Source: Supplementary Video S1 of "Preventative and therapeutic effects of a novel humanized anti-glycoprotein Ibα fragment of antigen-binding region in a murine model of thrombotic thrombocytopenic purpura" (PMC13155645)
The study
The authors test CA1001, a humanized Fab against platelet glycoprotein Ibα, the platelet receptor for von Willebrand factor (VWF), in mice lacking the VWF-cleaving protease ADAMTS-13, a model of thrombotic thrombocytopenic purpura.

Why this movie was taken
It belongs to the intravital confocal experiment. Adamts-13 null mice received FITC-labelled donor platelets of the same genotype (fluorescence shown in greyscale). Calcium ionophore A23187 (10 µl at 10 µmol/L) was dropped on the exposed vessel to activate endothelium and release VWF. The Methods say mesenteric vessels; the figure legend says cremaster venules. Mice received CA1001 (1.0 mg/kg, intravenous) or no drug; the file does not say which is shown, or whether more than one recording is joined. Single panel; the printed clock reads about -1 min in the first frame and 3 min 57 s in the last; time zero is presumably ionophore application. Scale bar 20 µm.

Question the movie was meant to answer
How do the labelled platelets behave in the vessel and at its wall before and after ionophore, and when and where does any change occur?

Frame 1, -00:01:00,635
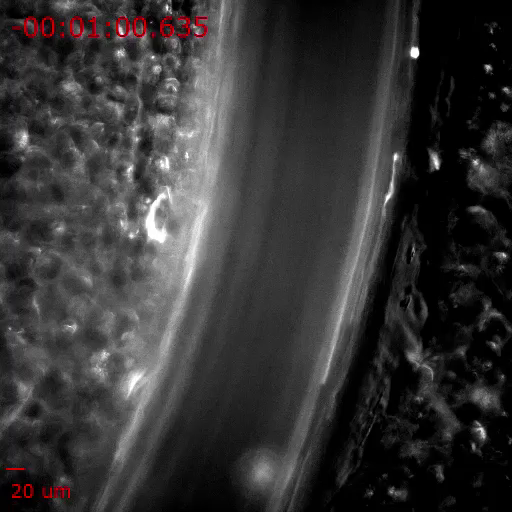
The vessel carries FITC-labelled platelets past an endothelium that stores VWF in Weibel-Palade bodies. Normally, ADAMTS-13 cuts newly released VWF before its longest, stickiest multimers accumulate. These mice lack that protease, so strings anchored to endothelium could persist, be stretched by flow and catch platelets through glycoprotein Ibα. Ionophore will raise endothelial calcium and force VWF secretion; CA1001 is meant to block the platelet's grip on it, though this recording's treatment is unstated.

One minute before time zero, the endothelium appears quiescent and the blood is probably flowing freely. The lumen, roughly 170–180 µm across, contains only faint streaks parallel to its axis, as expected when platelets travel too fast to be resolved individually, and no aggregate or string is evident on its inner face. The brighter lines along both margins follow the wall continuously. They may be platelets streaming along the wall and smeared during the exposure, or wall autofluorescence; they do not look like a layer of separate adherent platelets. The brightest bodies lie mostly outside the wall among rounded tissue cells and could be perivascular cells or platelets in small neighbouring vessels. One diffuse glow overlies the downstream or upstream end of the lumen, out of focus; a single frame cannot tell whether it is attached, or which way blood flows.

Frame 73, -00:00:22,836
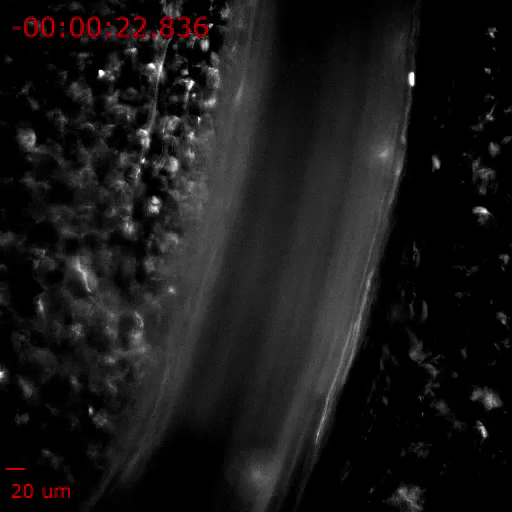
The endothelium still looks quiescent before time zero, and labelled platelets keep streaming without building up. The lumen stays open, filled with unresolved axial streaks, and no aggregate or lasting string forms along its inner face. The lines along the wall come and go from one frame to the next, as bright segments up to about 100 µm long that sometimes end in a dot. This suits platelets sweeping along the wall and smearing during the exposure better than fixed wall structure. Surrounding tissue briefly almost vanishes before returning, so focus or exposure also changes.

Two small bodies do stay put for a while. One, blurred, sits just inside the tissue-side wall from about -54 to -42 s and is gone by -35 s. The other, about 12 µm across, holds its place on the bare-side wall from about -47 to -35 s while the streaks pass it, then disappears. Each may be a few platelets held briefly by a little basally released VWF, but out-of-focus material remains possible. The diffuse glow in the lumen disappears and later reappears, so it is not a growing thrombus.

Outside the lumen, several bright, often elongated bodies appear, move or vanish within seconds while the dimmer rounded tissue cells stay put; they may be platelets passing through small vessels between those cells.

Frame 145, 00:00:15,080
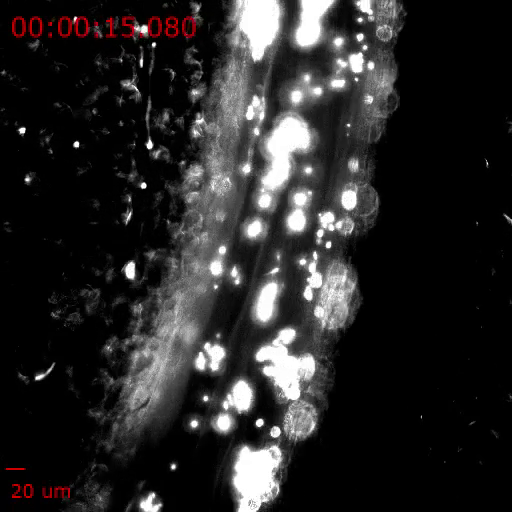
The vessel changes abruptly at time zero. Platelets stream freely until about -1 s. At 0 s the first bright bodies sit by the bare-side wall, by 0.9 s saturated clumps lie on both walls, more on the bare side, and by 5-7 s bodies also lie over the lumen. At 15 s saturated clumps, many 20–60 µm across, are scattered over it. The saturated share of the vessel rises from under 0.1% to about 2% by 4 s and nearly 10% by 14 s. The simplest reading is that calcium-driven endothelial exocytosis exposes uncleaved VWF, which catches passing platelets through glycoprotein Ibα. Such early, dense capture would suit an unblocked receptor, but does not identify the treatment.

Two diffuse discs about 50 µm wide appear in the lumen at 0.9 s, and one stays nearly in place until about 2.4 s; they are probably out-of-focus aggregates held on the near or far wall. Ring-edged bodies, some 35–50 µm wide, appear along the bare wall only from time zero and lie on or inside the lumen's earlier outline, so many are probably out-of-focus aggregates too.

The speed is extreme, and focus drifts during these 15 s. The tissue pattern nevertheless carries over from frame to frame across time zero, so a change of scene does not explain the onset. The bare-side margin moves inward by roughly 15 µm, from constriction or a shifted plane. Faint axial streaks between clumps suggest continuing flow; no VWF string is resolved.

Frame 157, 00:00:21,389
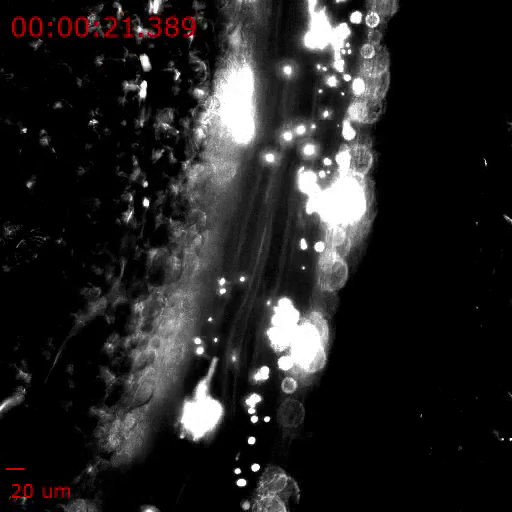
The platelet aggregates prove unstable: they clear, re-form and slide along the wall. At 16.6 s masses on the bare side are drawn into long axial streaks, as bodies moving during the exposure would be, and by 17.4 s most of the clumps over the lumen are gone and axial streaks are plain again. The 15 s clumps were therefore not firmly anchored, and the vessel is not occluded. From 18 s bodies gather again along both sides, and by 21.4 s some masses are 50–90 µm long. This fits platelet clumps breaking away, with endothelial VWF catching more, although focus shifts could exaggerate the cycle.

Several small, blurred bodies over the lumen creep only a few micrometres per second, probably held to the near or far wall. The wall clump on the tissue-rich side and a comet-shaped aggregate seem to shift about 50 µm in the last 0.8 s, in the direction of the comet's tail, probably downstream. Rapidly breaking and re-forming VWF–glycoprotein Ibα bonds permit such translocation. The tail may be platelets on a VWF string, but VWF is unlabelled.

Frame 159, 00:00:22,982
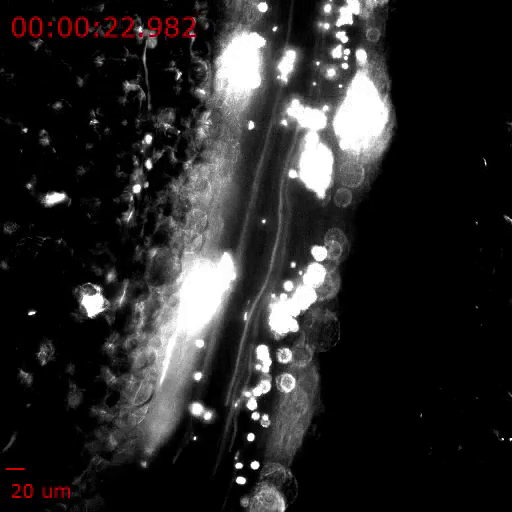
Platelet aggregates keep rolling or sliding along both walls at unequal speeds, while lumen flow continues. The large clump on the bare side travels about 90 µm in 1.6 s, and the tissue-side clump moves roughly 40 µm the same way, slowing in the second half. This shared direction strengthens the earlier guess of downstream. A neighbouring clump on the bare side stretches into a beaded band as its outer part advances and its inner part lags, so its attachments are probably uneven. Small bodies further upstream barely move, so this is not a shift of the whole field.

The comet-shaped aggregate is gone by 22.2 s, detached or out of focus. By 23.0 s another mass, about 80 µm long, occupies the tissue-side wall with a thin tail pointing upstream, perhaps a VWF tether under drag. Two sharper, continuous lines now run through the lumen; they may be platelet-decorated VWF strings, but streaming platelets would look similar.

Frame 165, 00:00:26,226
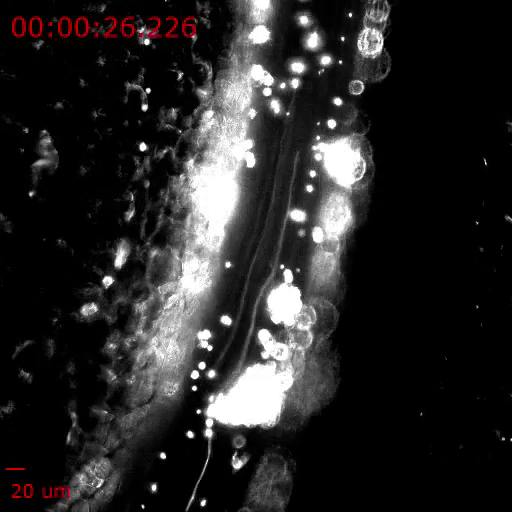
Platelet aggregates are now shed, split and replaced on the bare side, while the tissue side begins a fresh build-up. The large clumps at the downstream end smear by 23.8 s, and the bare-side ones are gone by 24.6 s. The beaded band on the bare side appears to split: its inner part rounds up and holds nearly still to 26.2 s, while the leading part probably moves on about 70 µm, then slows. This supports uneven attachment, with some glycoprotein Ibα–VWF contacts yielding before others.

A new mass appears on the bare side at the upstream edge at 24.6 s, moves roughly 90 µm in 0.8 s, then nearly stops and spreads inward, reaching about 85 µm across. Its thin, upstream-pointing tail may be a platelet-lined VWF tether holding it against flow. Opposite, a tissue-side mass about 80 µm long gathers by 26.2 s, and the saturated share of that half of the vessel doubles from about 4% to 9% within 1.6 s. Many small bodies along both walls barely move, so they are probably better anchored.

The lumen lines shift and fade, then reappear, weakening the idea of fixed strings.

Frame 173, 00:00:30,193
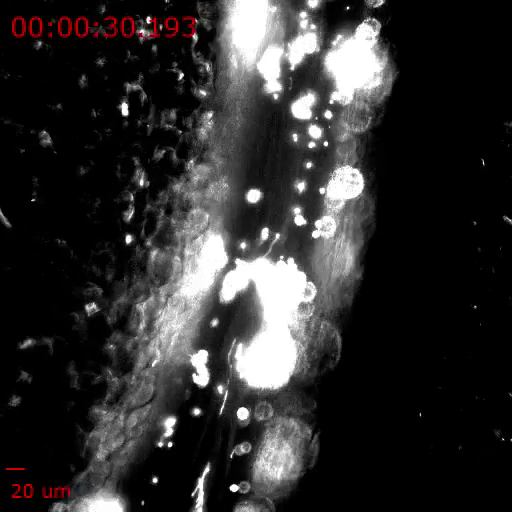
Platelet aggregates now consolidate as well as slide. On the bare side, the large mass creeps roughly 40 µm downstream by about 28.6 s, meets the smaller clump ahead, then nearly stops. Together they form an arch over 130 µm long that reaches most of the way across the visible lumen. This amends the last note's emphasis on shedding: capture and merging can now outpace loss locally. Downstream aggregates and faint axial streaks suggest that some flow persists.

Elsewhere, attachment still yields in steps. The other bare-side clump travels about 100 µm, alternating fast and slow phases, while the tissue-side mass lengthens, divides and has largely left its place by 30.2 s. Many smaller bodies creep or hold still, and some clusters enlarge.

Upstream of the arch, thin lines become brighter, beaded and branched, which strengthens the case for platelet-decorated VWF strings there, perhaps under tension. The smooth mid-lumen lines fade and remain ambiguous. Such capture would suit unblocked glycoprotein Ibα, though treatment remains unknown.

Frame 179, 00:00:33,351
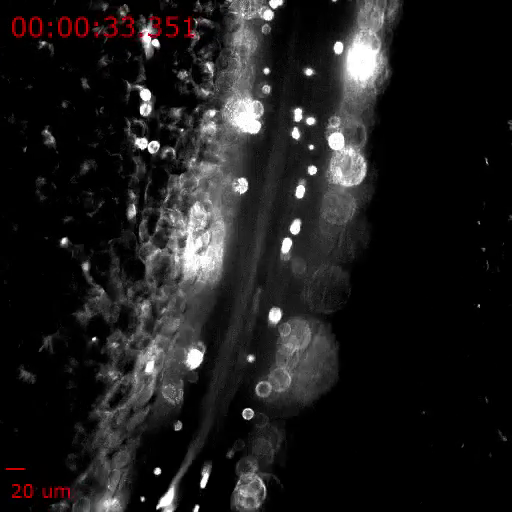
The platelet arch fails mechanically: the aggregate outgrows its grip, and most of it probably embolizes. It creeps about 20 µm downstream by 31.0 s, with a thin strand reaching into its hollow, then leaves its site within 0.8 s. At 31.8 s a mass over 100 µm long, trailed by feathery streaks, fills the bare side at the downstream edge; it is gone by 32.5 s. Drag rises as a clump projects into flow, so its VWF–glycoprotein Ibα contacts probably gave way together. The last note's local consolidation was therefore brief.

On the tissue side, platelets gather into a new cluster roughly 50 µm long, which breaks into pieces by 32.5 s and is largely gone by 33.4 s. Sharper tissue cells suggest some focus change as well. Small bodies remain along both walls, so capture persists, while the lumen looks open. Upstream, a bright clump now trails a smooth streamer downstream, possibly platelets on tethered VWF or shed from it.

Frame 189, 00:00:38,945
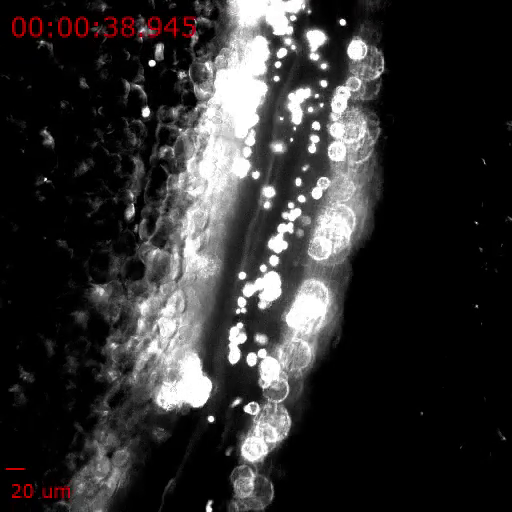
Platelet capture now outpaces loss along both walls, without closing the vessel. Scattered clumps on the downstream tissue-side wall give way, mainly between 35.8 and 37.3 s, to a nearly continuous mass about 190 µm long by 38.9 s. Further upstream, a body about 20 µm across stays almost in place and grows to roughly 55–60 µm, probably helped by an elongated aggregate seen just upstream at 37.3 s docking onto it. Held platelets plus more exposed VWF would catch others, so growth can feed itself.

On the bare side, small microaggregates multiply into a broken axial chain. One cluster gathers pieces while advancing about 60 µm downstream over 4 s, roughly 15 µm/s, consistent with glycoprotein Ibα bonds that slip and re-form. VWF strings could align the chain, but so could the wall. A dark central lane with faint streaks suggests continuing flow.

The ring-edged bodies along the bare side shift, change size and grade into bright dots, so many are probably aggregates lying out of focus at other depths; sharper focus may also inflate the count of small bodies.

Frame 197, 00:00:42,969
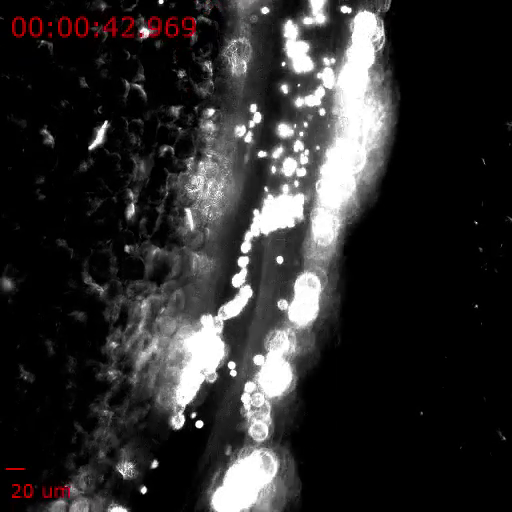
Platelet masses now fail on one wall while others link up across the lumen. The large tissue-side mass downstream compacts to roughly 160 µm long by 41.4 s, then its trailing edge sweeps about 140 µm downstream in 0.8 s and it has left by 43.0 s. This sudden slide suggests that many VWF–glycoprotein Ibα contacts yielded together, so the last note's "capture outpaces loss along both walls" no longer holds there. On the bare side, aggregates extend into a nearly continuous sheath about 240 µm long.

The mid-lumen cluster advances roughly 75 µm in 4 s, gathering pieces as its trailing limbs stretch into a beaded strand. By 43.0 s this strand, over 100 µm long, appears to join the upstream tissue-side clump. Flow pulling the head while the tail is held would produce this shape, so a platelet-decorated VWF tether is likely, though VWF is unlabelled and overlap in projection could mimic the bridge. Open dark lanes remain, so the vessel is probably not occluded.

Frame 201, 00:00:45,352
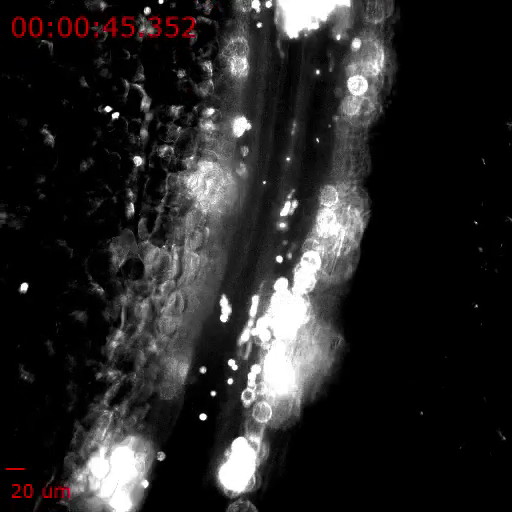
The platelet network across the lumen now breaks loose, and much of it probably embolizes. By 43.8 s the mid-lumen cluster has advanced about 35 µm and its beaded strand has parted from the tissue-side clump, so their join was at best a weak contact. By 44.5 s strand, cluster and scattered microaggregates have given way to one downstream mass over 130 µm long, probably through merging; it then moves roughly 100 µm in 0.8 s to the downstream edge. The bare-side sheath breaks up and leaves in the same direction. Greater drag on larger clumps probably overcame their VWF–glycoprotein Ibα contacts: small bodies upstream barely move and stay sharp, so focus alone cannot explain the loss.

The tissue-side clump creeps at about 20 µm/s, then disappears. Capture nevertheless continues upstream, where bare-side aggregates build to about 120 µm long and a new tissue-side mass appears. Axial streaks fill the cleared lumen, showing that flow persists.

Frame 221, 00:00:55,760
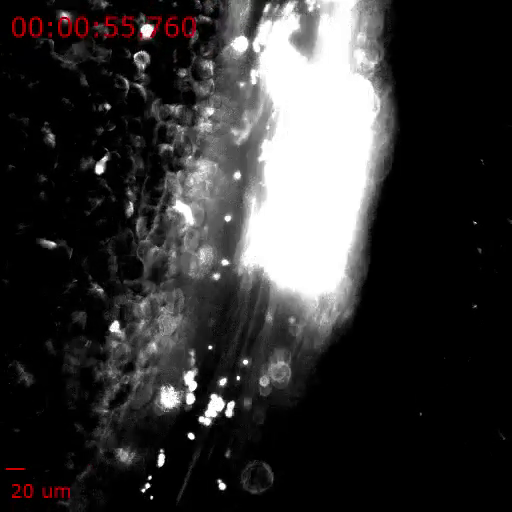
Platelet aggregation now reaches a new scale, producing a mass that may obstruct much of the lumen. Until about 55 s the build-up is gradual: microaggregates multiply from a few scattered bodies into broken axial chains and clusters 60-80 µm across. A tissue-side mass holds roughly in place from 47 to 53 s, stretching to about 130 µm and then rounding up, but is gone by 54.2 s. At 55.0 s the downstream clusters are already drawn out along the axis.

Within the next 0.8 s, a saturated aggregate about 300 µm long and 115 µm wide fills the bare side and centre, reaching the downstream edge. The platelet chains there vanish into or behind it. Nothing so large lay upstream in the view 0.8 s earlier, and local capture could not act so fast; an embolus from upstream probably swept in, gathering loosely held clusters. For its front to cross the whole view in that time it would have had to travel faster than about 600 µm/s, so smearing during the exposure and out-of-focus glare probably exaggerate its length. One frame cannot show whether it is anchored or passing.

A tissue-side lane and upstream streaks suggest that some flow remains. Thin lumen lines persisting between 47 and 54 s, some beaded, modestly revive the VWF-string reading.

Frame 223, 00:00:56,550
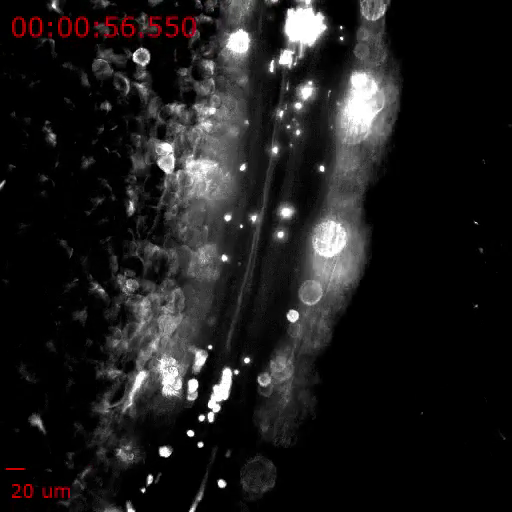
The giant platelet mass was a passing embolus rather than an anchored, occlusive thrombus. It clears the field within 0.8 s, so its rear moved at least about 300 µm, or roughly 400 µm/s. That is far faster than the aggregates that slide on slipping VWF–glycoprotein Ibα bonds, so flow was probably carrying it, and any obstruction was brief. The dense clusters that filled the bare side and centre just before it came are gone too; the embolus probably swept them up, leaving the lumen much emptier than before. The clump about 40 µm across at the downstream edge may be a fragment it left behind.

Several small tissue-side aggregates shift by no more than about 10 µm as it passes, so they are probably firmly held, or lie in a different plane from the embolus. Upstream, capture continues: a loose cluster now forms an axial column about 50 µm long, and the neighbouring tissue-side mass lengthens to about 40 µm.

A thin, partly doubled line about 300 µm long is now plain in the cleared lumen, with small aggregates along its downstream part. This suits platelets held on a flow-stretched VWF string, although a streamline or wall fibre remains possible.

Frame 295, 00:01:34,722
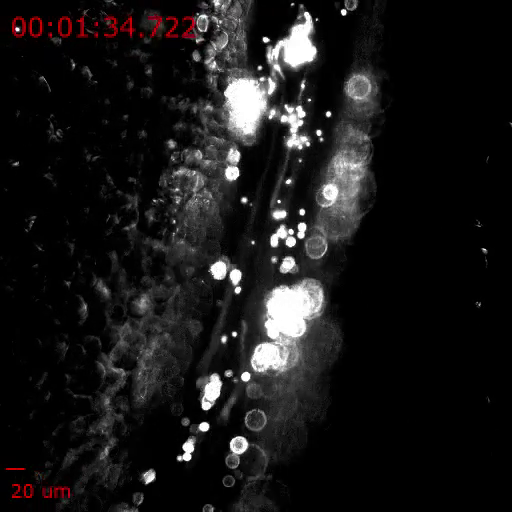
Platelet capture, merging and loss continue, but the vessel carries less than half its earlier load: saturated aggregates cover about 4-5% of it on average, against roughly 10% between 30 s and the embolus. Less VWF or fewer available platelets could explain this, and so could the clearing itself.

On the bare side, scattered clusters at 63 s become a nearly continuous chain about 190 µm long by 69 s, whose dense part bunches and smears at 70 s and is gone by 71 s. Further upstream on the same wall, two neighbouring clumps then fuse by 72.5 s into a mass over 100 µm long. It creeps at about 15-20 µm/s to 75 s, jumps roughly 80 µm in the next 0.8 s, becoming about 85 µm wide with feathery downstream extensions, and has left by 76.5 s. The wall thus builds an aggregate in place, it slides on VWF–glycoprotein Ibα contacts, then they give way together. Recruitment is presumably on VWF that ADAMTS-13 cannot trim.

By 95 s masses about 60 µm long occupy both walls at different levels; the bare-side one has held roughly in place for several seconds. Dark lanes remain, so the lumen is probably still patent. Thin lumen lines come and go along shifting courses, so mobile VWF strings or streamlines seem likelier than fixed wall fibres.

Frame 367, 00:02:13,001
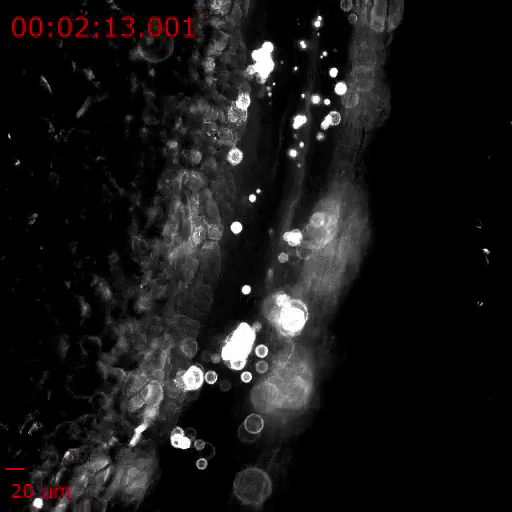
Platelet capture and loss continue, and the two walls now hold their aggregates differently. A bare-side mass comes into view at the upstream end at about 107 s, grows, and creeps downstream at roughly 17 µm/s until 111 s while joined to a thick band along the wall. It then speeds up, covers its last 90 µm or so within about a second, and is gone by about 115 s. Creep followed by sudden release suggests that drag finally exceeds its VWF–glycoprotein Ibα contacts. Opposite, a tissue-side clump up to about 65 µm long stays almost in place from about 108 to 117 s. A second one, near the same site, grows from about 123 to 128 s to twice its area with hardly any movement, then leaves by 130 s. Large aggregates can therefore hold for several seconds, probably where VWF is well anchored or flow is slower.

Blurred axial bodies, probably platelets in motion, appear at 127 s. By 133 s the lumen is again largely open, with sparse microaggregates and two clumps roughly 40-50 µm long; such lulls have been brief before.

A thin mid-lumen line at 107 s is sinuous for over 100 µm, which favours a flexible, platelet-decorated VWF string over a streamline. Bright strands also appear in the tissue beyond the wall, possibly platelets in small branch vessels.

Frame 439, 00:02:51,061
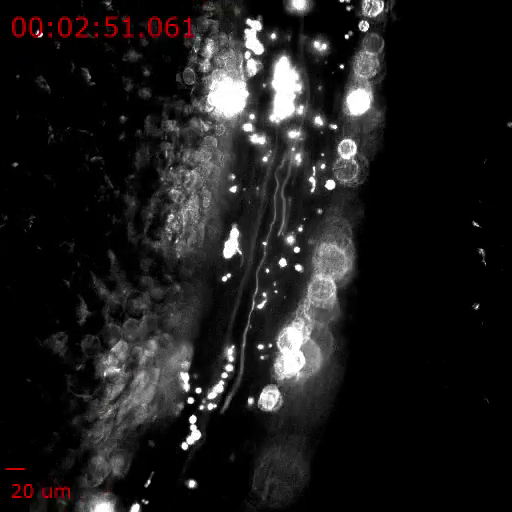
The system returns to vigorous platelet capture. By 139 s, aggregates again line both walls and dot the lumen, and at 143 s a lumen mass trails long strands upstream. A chain of bare-side masses spans about 135 µm at 152 s, and two of its members creep only a few micrometres per second until about 158 s, so they are fairly well held.

A much larger mass then enters on the bare side at the upstream end at about 160 s. It appears to take up a clump already held there, slides some 270 µm downstream in about 3 s, and slows to roughly 15 µm/s as a saturated body about 75 by 90 µm. It stays until 166 s and has left by about 167 s. An arriving embolus can therefore be caught again by the wall for a few seconds, presumably on VWF, before it goes. At 171 s a lumen aggregate about 70 µm long and a rounded tissue-side mass, about 40 µm across, are present, with dark lanes between them.

The lumen lines are now the clearest so far: a bright, sinuous strand appears at 158 s, lines exceed 300 µm at 165 s, and two wavy, roughly parallel lines remain at 171 s. At 165 s one seems to end in a clump. This favours VWF strings bundled with platelets or platelet membrane, with slack where tension is low. However, much of their length is smooth rather than beaded, VWF is unlabelled, and wavy wall fibres entering focus remain possible.

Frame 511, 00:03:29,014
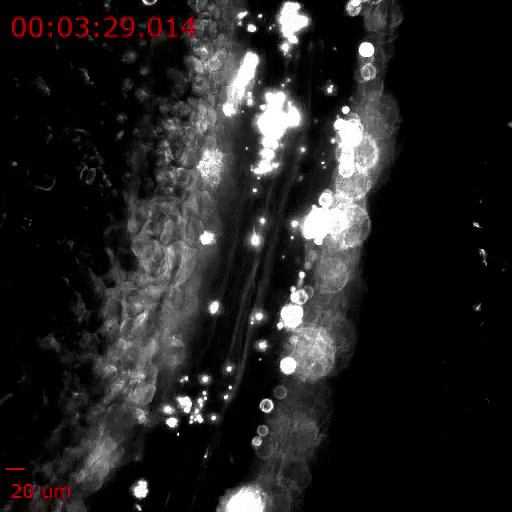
Platelets keep being captured and lost on both walls, and at three and a half minutes the vessel still has no lasting thrombus. By 177 s tissue-side aggregates form a chain over 100 µm long. By 184 s much of this has cleared, leaving an aggregate about 60 µm long with a thin, slightly wavy strand hanging from one end, probably platelets or their membrane on a VWF tether. A bare-side band about 130 µm long at 190 s has broken into clusters by 191.5 s.

Not everything turns over so fast. An elongated lumen aggregate, about 80 µm long, gathers by 191.5 s and stays within roughly 20 µm of its place until 200 s, then moves off downstream within about a second. It lies over the lumen, so it is probably held to the near or far wall. The lumen is then sparse at 203 s. From about 207 s another mass, up to 80 µm long, creeps slowly over the lumen, and by 209 s new masses sit on the bare side, though overlapping ring-edged bodies blur their extent.

The lumen lines change from wavy to straighter, and one is kinked at 203 s, which fits flexible strings under varying tension. One course recurs closely at 171 and 209 s, so an anchored string or a wall fibre remains possible.

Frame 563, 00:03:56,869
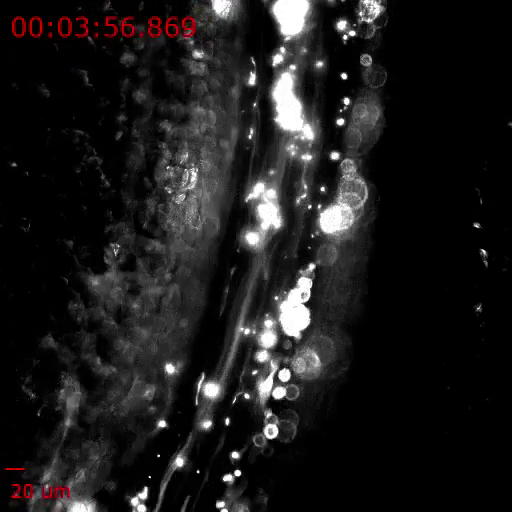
Platelet capture is still active at the end of the recording, nearly four minutes after time zero, with turnover rather than lasting occlusion. A tissue-side mass grows over about 2 s to roughly 85 µm long at 213 s and has left by about 215 s. In contrast, two bare-side aggregates, about 30-45 µm long, persist: one from the start of this interval to about 221 s, the other from about 210 to 223 s. They creep downstream by only some 40-50 µm, about 3-4 µm/s, while gaining and losing small neighbours. That stretch probably offers persistent, well-anchored VWF, so the same platelets can be held there for over 10 s. The lumen is relatively sparse from about 218 to 228 s, but by 237 s masses roughly 60-70 µm long again occupy it.

The strands are now the strongest evidence for VWF. A bright, wavy one over 200 µm long lies in the lumen at 223 s, several run parallel at 232 s, one with a sharp bend, and at 237 s short curled pieces appear while small clumps sit along a longer strand. This weakens the wall-fibre alternative kept open in the last note: platelet-decorated, flexible tethers, some perhaps broken and recoiled, fit better. VWF remains unlabelled, and active capture alone cannot identify the treatment.

